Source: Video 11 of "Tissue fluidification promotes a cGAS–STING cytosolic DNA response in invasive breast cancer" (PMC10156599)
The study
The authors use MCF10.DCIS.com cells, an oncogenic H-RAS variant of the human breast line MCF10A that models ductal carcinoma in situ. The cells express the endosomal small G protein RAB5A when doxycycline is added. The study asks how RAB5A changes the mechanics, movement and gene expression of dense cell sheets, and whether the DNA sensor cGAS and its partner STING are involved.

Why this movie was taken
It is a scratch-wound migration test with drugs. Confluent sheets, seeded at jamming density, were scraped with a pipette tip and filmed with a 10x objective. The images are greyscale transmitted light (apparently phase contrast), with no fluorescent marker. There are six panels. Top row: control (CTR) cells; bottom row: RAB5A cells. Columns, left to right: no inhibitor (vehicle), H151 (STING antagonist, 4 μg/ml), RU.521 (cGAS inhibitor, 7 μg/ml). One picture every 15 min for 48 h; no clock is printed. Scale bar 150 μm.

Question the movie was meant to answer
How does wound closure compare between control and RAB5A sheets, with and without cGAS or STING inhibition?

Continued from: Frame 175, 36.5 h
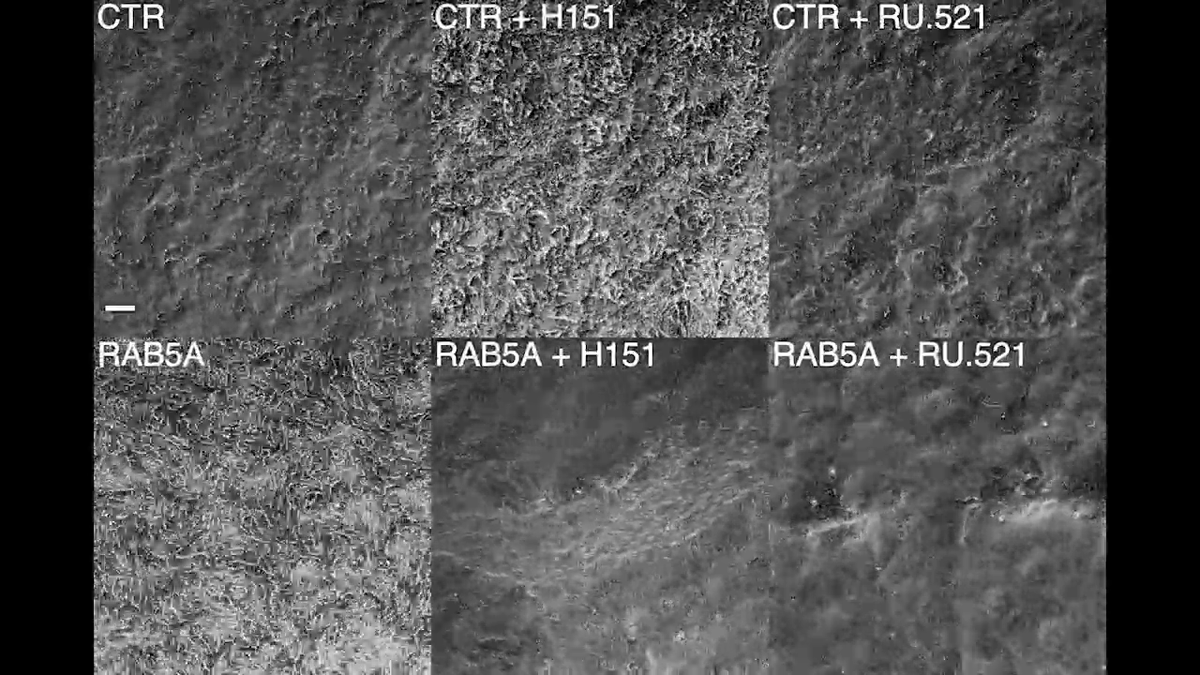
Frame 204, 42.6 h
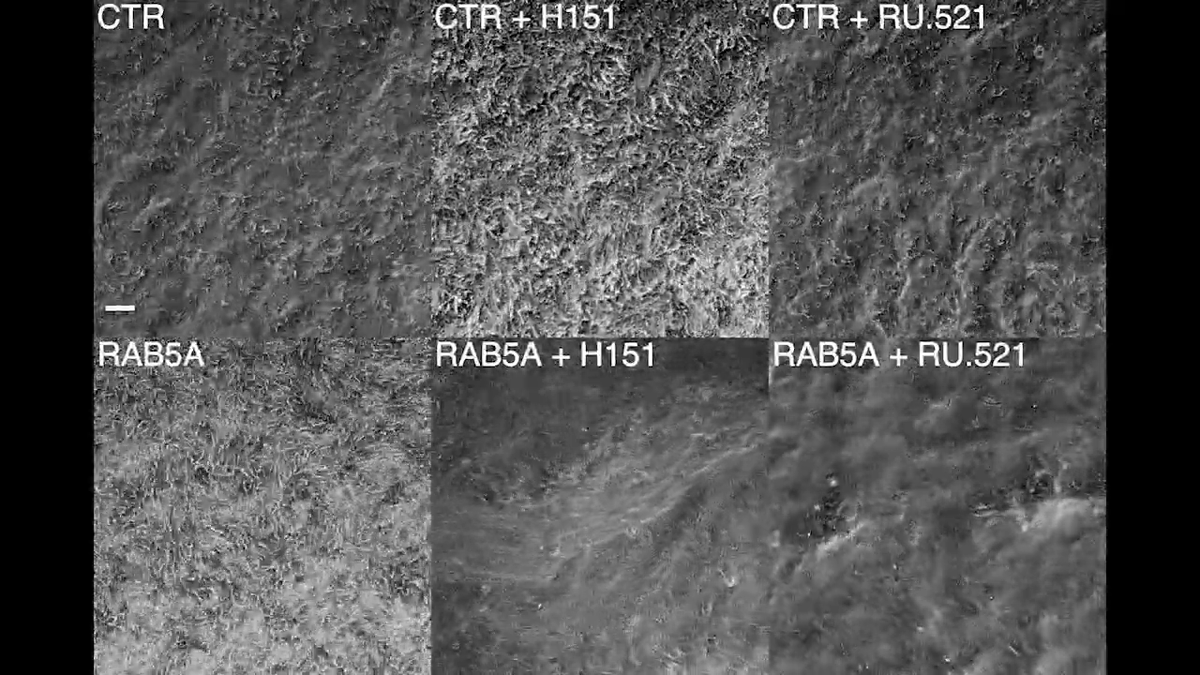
The joined RAB5A sheets are still flowing almost two days after wounding, and STING antagonism has not frozen them. In RAB5A + H151, the raised end of the band moved roughly another 200–300 µm into the facing sheet, about 40–50 µm/h and somewhat faster than before, while the other end held. Continued shear is probably drawing the tissue out along the slope. In RAB5A + RU.521, one ridge remnant shrank to a small patch and the other narrowed, so piled cells are probably still spreading.

In RAB5A, tissue near the middle of the field drifted roughly another 100 µm before slowing, while the outlined state itself persisted at about the same strength. CTR + H151 clumps likewise persist. The finer, smeared look of some frames comes from video compression and should not be read as cells re-tightening their contacts.

Outlined cells became more numerous in untreated and RU.521 controls, although both sheets stayed nearly still. That separates the two properties: a sheet can acquire the outlined look without regaining flow. Denser packing after division could produce it, although no divisions are resolved. The CTR + RU.521 seam is now gone.

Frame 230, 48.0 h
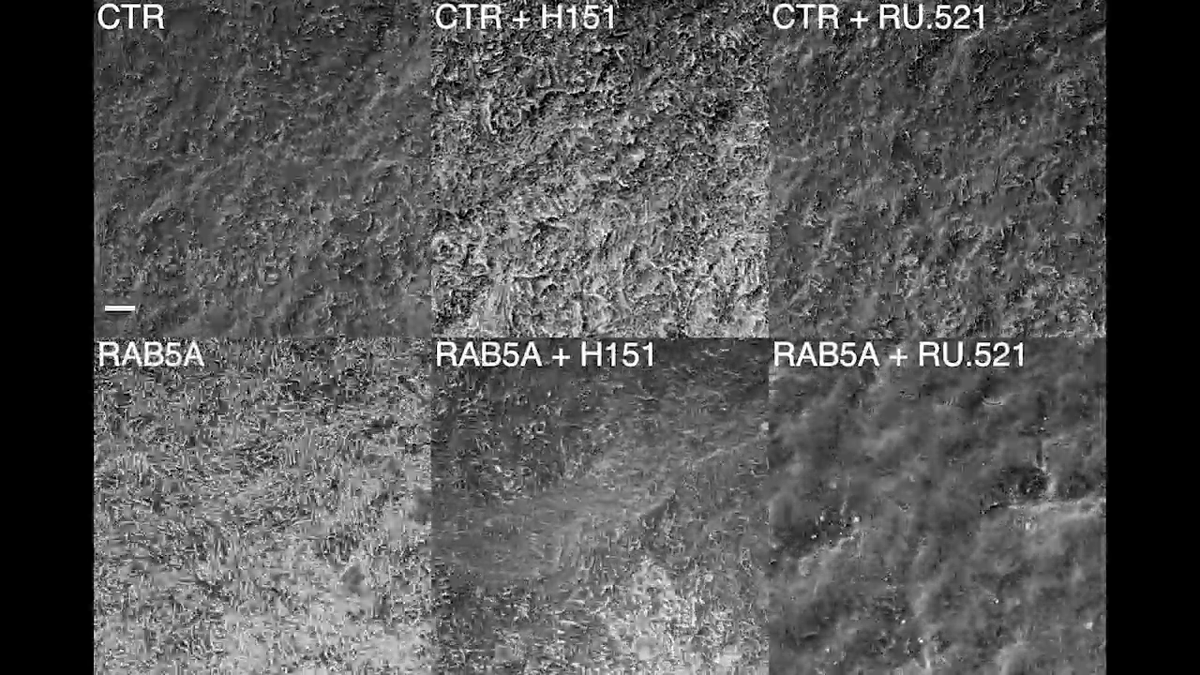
The outlined state has now emerged in RAB5A + H151, so STING antagonism does not block it. Outlined cells gathered beside the slanted band from about 44 h, forming a bright patch roughly 400–500 µm across, and others appeared across the band. This is slower and patchier than the early RAB5A sweep, and its absence there at 11 h was at most a delay. Cells may be packing, growing taller or loosening contacts locally as the dense sheet ages, though focus may contribute. The band's shear largely paused.

Untreated and RU.521 controls gained still more outlined cells while remaining nearly stationary, and CTR + H151 kept its curled clumps. The outlined state has therefore appeared, at different times, in every field except RAB5A + RU.521, where it is at most sparse. It looks like a common late condition of dense sheets rather than a signature of RAB5A or of either drug. RAB5A cells stayed outlined and still drifted, and their sheet kept smooth patches about 100 µm wide; these could be flattened cells or small openings.

One RAB5A + RU.521 ridge remnant nearly vanished; the other thinned beside a new crosswise ridge, suggesting continuing tension or buckling.

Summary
Scraping removes confinement from one side of a dense epithelial sheet. Edge cells can then advance, but closing a millimetre-scale gap also requires cells behind them to move. RAB5A sheets did this early: gaps began to shrink within 1–2 h, and by 6.1 h edges had advanced about 400–550 µm, in untreated tissue visibly carrying cells from well behind the front. All three RAB5A wounds sealed at about 8–8.6 h. Untreated control edges had barely moved by 6 h and drug-treated ones only 70–180 µm, then all accelerated. By 13.2 h cells deep in CTR + H151 were also moving forward. Drug-treated controls sealed by about 15 h and untreated control by about 17 h. RAB5A probably eases release from jamming; in earlier work it reawakened flow in arrested epithelia and altered receptor and adhesion trafficking [PMC12442610], although junctions and endosomes are not visible here.

Closure did not freeze RAB5A tissue. Its seams tilted, sheared or levelled, and in RAB5A and RAB5A + H151 regions wandered by 100–300 µm over several hours, late in the movie. Untreated and RU.521 controls became nearly stationary once sealed, although their seams faded. Cells became individually outlined across RAB5A around 9–13 h, across CTR + H151 mainly after 18 h, in the other controls gradually after about 31 h, and in patches of RAB5A + H151 after about 44 h.

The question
RAB5A sheets closed in about half the time of controls, and neither cGAS nor STING inhibition removed that advantage. At 11.3 h all RAB5A wounds are sealed while all controls remain open; by 18.2 h every wound is closed. Unequal starting widths do not explain this: RAB5A + H151 crossed about 1.5 mm by 8.6 h, whereas control gaps of 1.4–1.5 mm took 15–17 h. RAB5A acted on both parts of the response: closure started about 3–5 h earlier and ran at about 220–250 µm/h rather than 140–180 µm/h. Drug-treated controls closed slightly earlier than untreated control, but well-to-well variation could account for that. RU.521 does inhibit human cGAS in other cells [PMC7200739], yet nothing here reports target inhibition. The movie answers clearly for the large RAB5A effect and partly for the drugs: with one field each, small effects or incomplete block remain possible.

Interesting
1. Control sheets stalled for about 5–7 h and then moved at roughly 60–80% of the RAB5A rate. RAB5A may lower the barrier to starting flow as well as raise its speed. Fairly sure of the two-part difference, less of the cause; recovery from scraping damage is an alternative for the delay. Test with barrier-removal wounds, velocity mapping and traction measurements.

2. The outlined state swept through the closed RAB5A sheet at about 600 µm/h, faster than crawling, yet eventually appeared in most fields, including nearly motionless untreated control. Dense control sheets in the study's other movies are outlined throughout. It may report cell height or packing, a relayed contraction, or focus, and is not specific to RAB5A or to fluidity. The spread is clear, its cause is not. Test with z-stacks, plus E-cadherin, myosin and ERK reporters.

3. Joined RAB5A sheets stayed fluid while controls did not: the RAB5A + H151 band moved at about 30 and then 40–50 µm/h at one end between 30 and 43 h, and RAB5A tissue swayed back and forth, whereas untreated and RU.521 control structures moved only slowly and little. This could reflect lasting fluidity under unbalanced forces. The motion is fairly certain, the forces are not. Test by differently labelling the facing sheets, with stress mapping and larger fields.

